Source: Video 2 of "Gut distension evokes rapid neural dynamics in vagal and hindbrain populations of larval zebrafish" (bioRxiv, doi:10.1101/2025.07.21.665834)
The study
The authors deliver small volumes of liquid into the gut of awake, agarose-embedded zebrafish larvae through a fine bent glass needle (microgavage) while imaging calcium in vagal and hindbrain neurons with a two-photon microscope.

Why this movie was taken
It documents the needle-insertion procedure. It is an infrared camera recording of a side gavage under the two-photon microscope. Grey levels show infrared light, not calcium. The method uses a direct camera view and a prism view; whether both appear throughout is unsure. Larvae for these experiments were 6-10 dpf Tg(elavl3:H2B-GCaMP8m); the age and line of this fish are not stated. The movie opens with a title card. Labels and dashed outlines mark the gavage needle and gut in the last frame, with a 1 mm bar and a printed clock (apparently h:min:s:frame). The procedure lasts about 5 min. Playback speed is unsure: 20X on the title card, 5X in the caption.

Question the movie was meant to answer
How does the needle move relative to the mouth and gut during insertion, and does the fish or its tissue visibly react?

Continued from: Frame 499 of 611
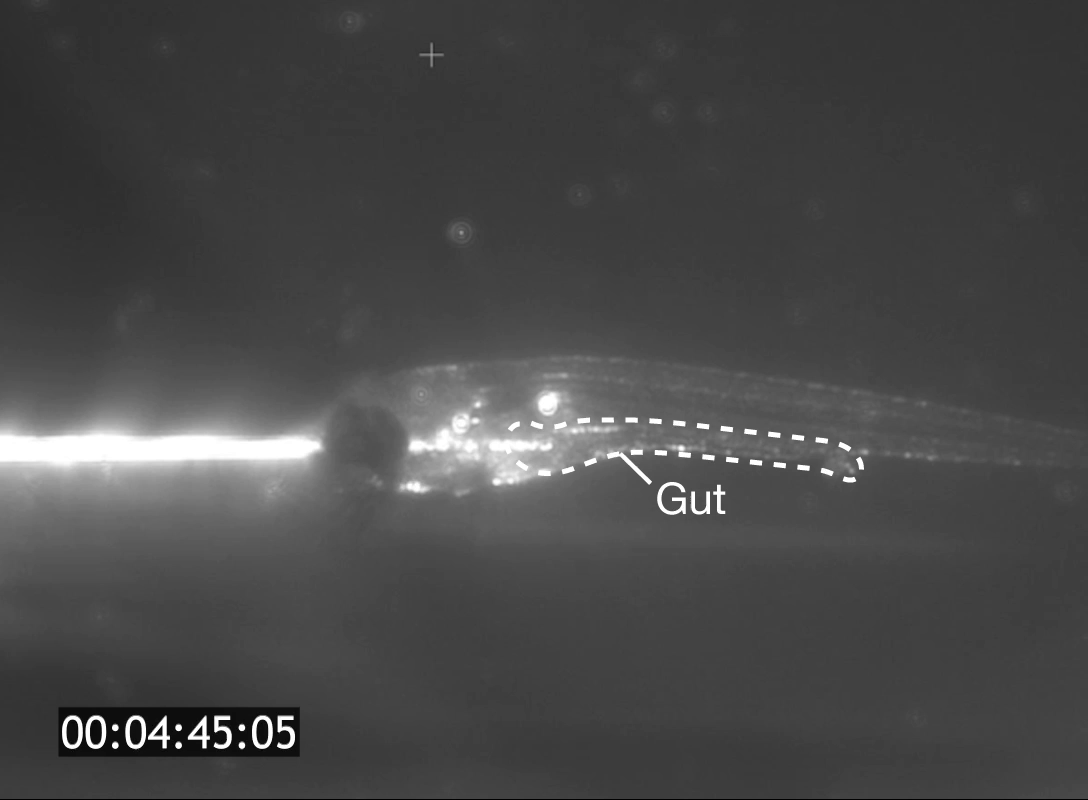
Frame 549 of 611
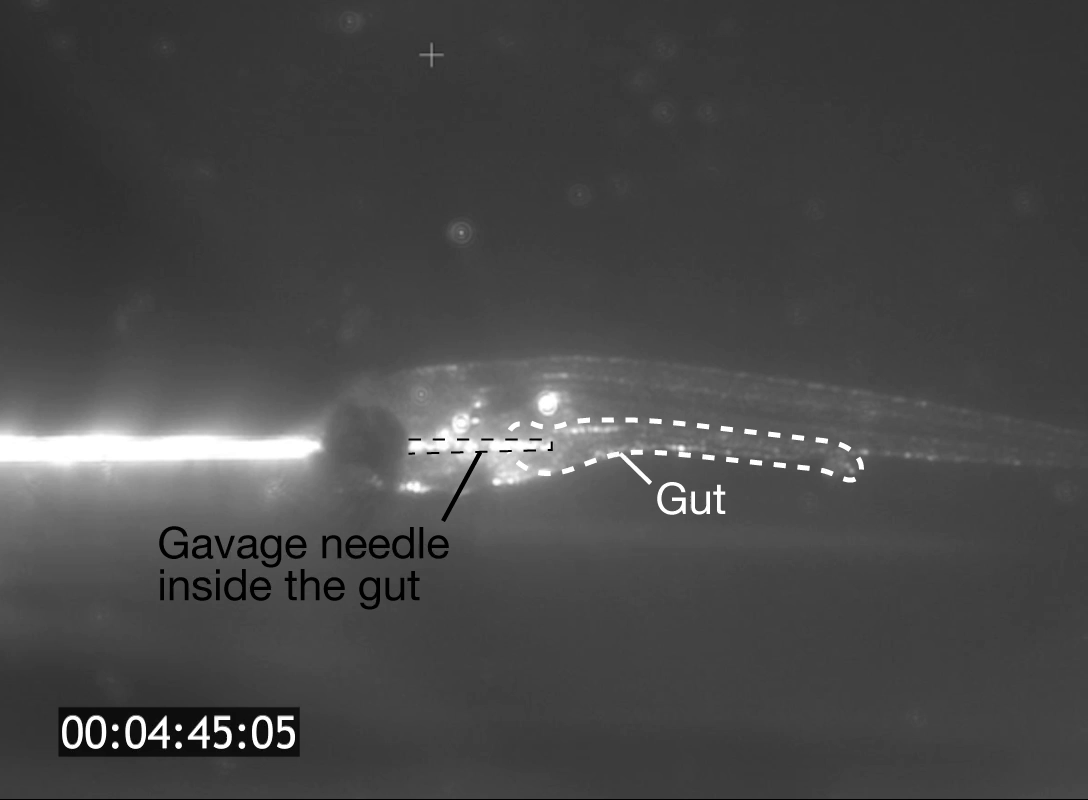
The authors now identify the streak behind the eye as the gavage needle, supporting my reading that the glass passes through the pharynx and oesophagus and ends in the front of the intestinal bulb. Their needle outline runs from the rear of the eye to beneath the swim bladder, and a little under a third of it overlaps the outlined gut. Most of the internal shaft therefore lies ahead of the bulb, so touch and stretch endings of the pharynx and oesophagus probably face steady contact before any liquid arrives. That is why a needle-only or neutral-liquid control would matter when interpreting vagal responses. The shallow tip position probably also limits the risk of piercing the thin gut wall, and the oesophagus may close around the glass and reduce backflow, though neither is shown here.

The larva itself provides no new evidence, because the image is still held at 4:45. The outline is an interpretation of a side view, so left-right position and an intact lumen remain unproven.

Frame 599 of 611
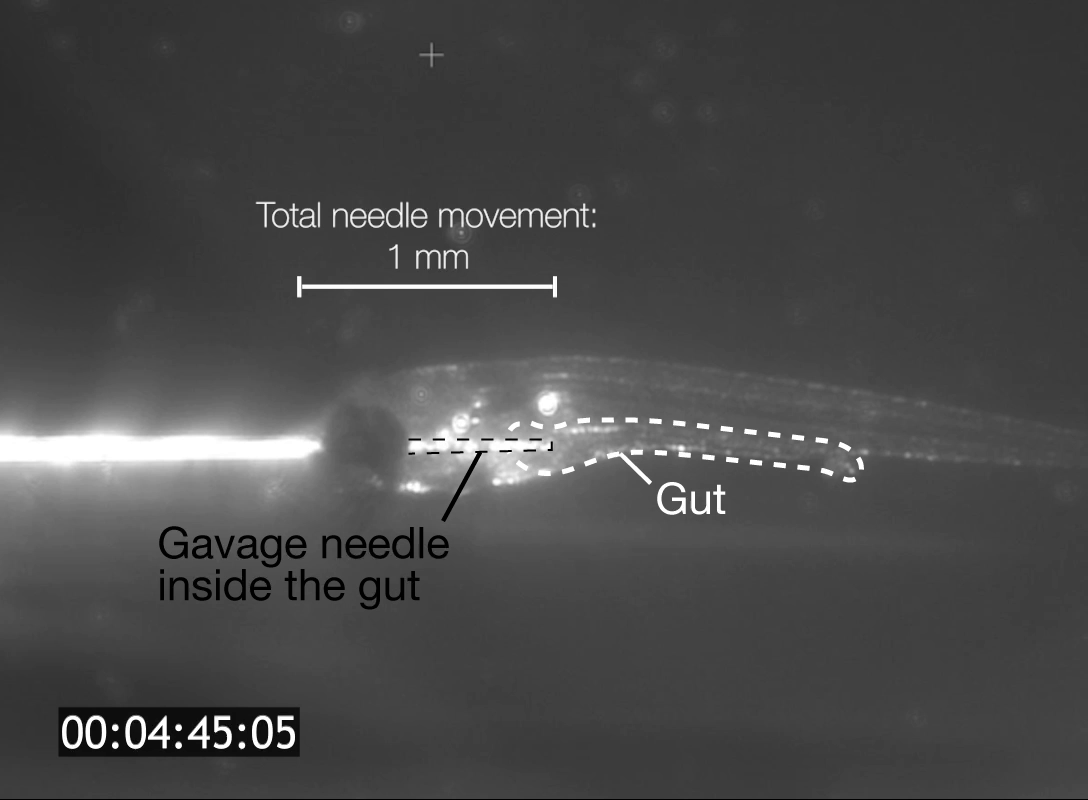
The needle's passage through the mouth, pharynx and oesophagus now has a scale: the authors report 1 mm of total movement. Their bar ends at the needle tip and starts about 0.1 mm ahead of the eye, where the shaft met the snout at the outset, so it marks travel from the mouth to the front of the intestinal bulb. By that scale the eye is roughly 0.3 mm wide, the outlined internal shaft nearly 0.6 mm long, and about 0.17 mm of it overlaps the 1.4 mm gut outline.

The bar agrees with the movement I followed. About a third of a millimetre went in through the mouth before 1:10, hidden behind the eye. A little more probably followed under glare before 2:44, and rather more than half a millimetre passed through the pharynx and oesophagus afterwards. Touch endings there could therefore have been engaged almost from the start, long before the glass showed behind the eye.

The swim bladder's tailward shift of about 25 µm is a fortieth of that travel, so the foregut mostly let the glass slide past. The larva is still a held image at 4:45, so it adds nothing about its reaction, and no liquid delivery is shown.

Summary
The larva's mouth, pharynx and oesophagus form a passage to the intestinal bulb, and the needle uses it to bypass taste and active swallowing. From other work, touch and stretch endings line this route, and vagal neurons carry gut signals to the hindbrain.

Insertion begins almost at once. From the first seconds to about 1:09, marks on the shaft slide headward by about a third of a millimetre while the visible end stays fixed at the snout. The glass is therefore probably entering the mouth, with its tip hidden behind the eye. It then rests through the prism interlude (about 1:20 to 1:47), which probably shows it in line with the midline between the eyes. A little more may go in under glare before 2:40. The tip emerges behind the eye at about 2:40-2:48, and the shaft then advances through the pharynx and oesophagus in small steps, with brief slips back near 3:52 and 4:04. It is levelled from about 4:10, and by 4:38 it ends beneath the swim bladder, probably in the front of the bulb. The clock stops at 4:45; no liquid delivery or distension is seen.

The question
The movie largely answers how the needle moves. It goes about 1 mm along the mouth-to-gut axis, with pauses and small reversals, and is lifted and then levelled as it goes deeper. Frames 73-157 show the early feed, 273-281 the emergence behind the eye, 281-393 the main advance, 395-419 the levelling, and 599 the authors' 1 mm bar. A side view cannot prove that the tip lies within the lumen.

The fish shows no sustained struggle or trunk bend, but its tissue does yield. As the glass advances after 2:48, the swim bladder moves tailward by about 25 µm and spots near the ear by about half as much. The rear trunk and vent stay still (compare frames 277, 353 and 393). Ear and skin spots partly return on levelling. The front of the lower jaw also drops slightly between 0:30 and 0:48. Brief twitches could be missed, agarose restrains movement, and neural responses are invisible here.

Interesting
1. The swim bladder and front belly moved tailward in step with the needle while the vent did not. The foregut region is probably slightly compressed, enough perhaps to excite stretch-sensitive vagal endings before any liquid arrives. I am fairly confident of the shift, although reflections changed too. Hindbrain calcium imaging during needle-only insertion and withdrawal would test its effect.

2. That shift was only about a fortieth of the total travel. The lining may be compliant and slippery enough to let the glass slide. I am confident of the ratio but not of the cause. Labelling the oesophageal epithelium and muscle would reveal local stretch or damage.

3. The larva showed no visible struggle, even as glass passed its lips in the first minute. Touch to the head activates trigeminal neurons, and the touch-evoked escape habituates rapidly (PMC6449028). Slow contact may be too gentle, the reflex habituated, or movement blocked by agarose. Confidence is moderate for the absence of sustained movement and low for its cause. Fast video of tail-freed larvae with trigeminal and vagal calcium imaging could separate these.

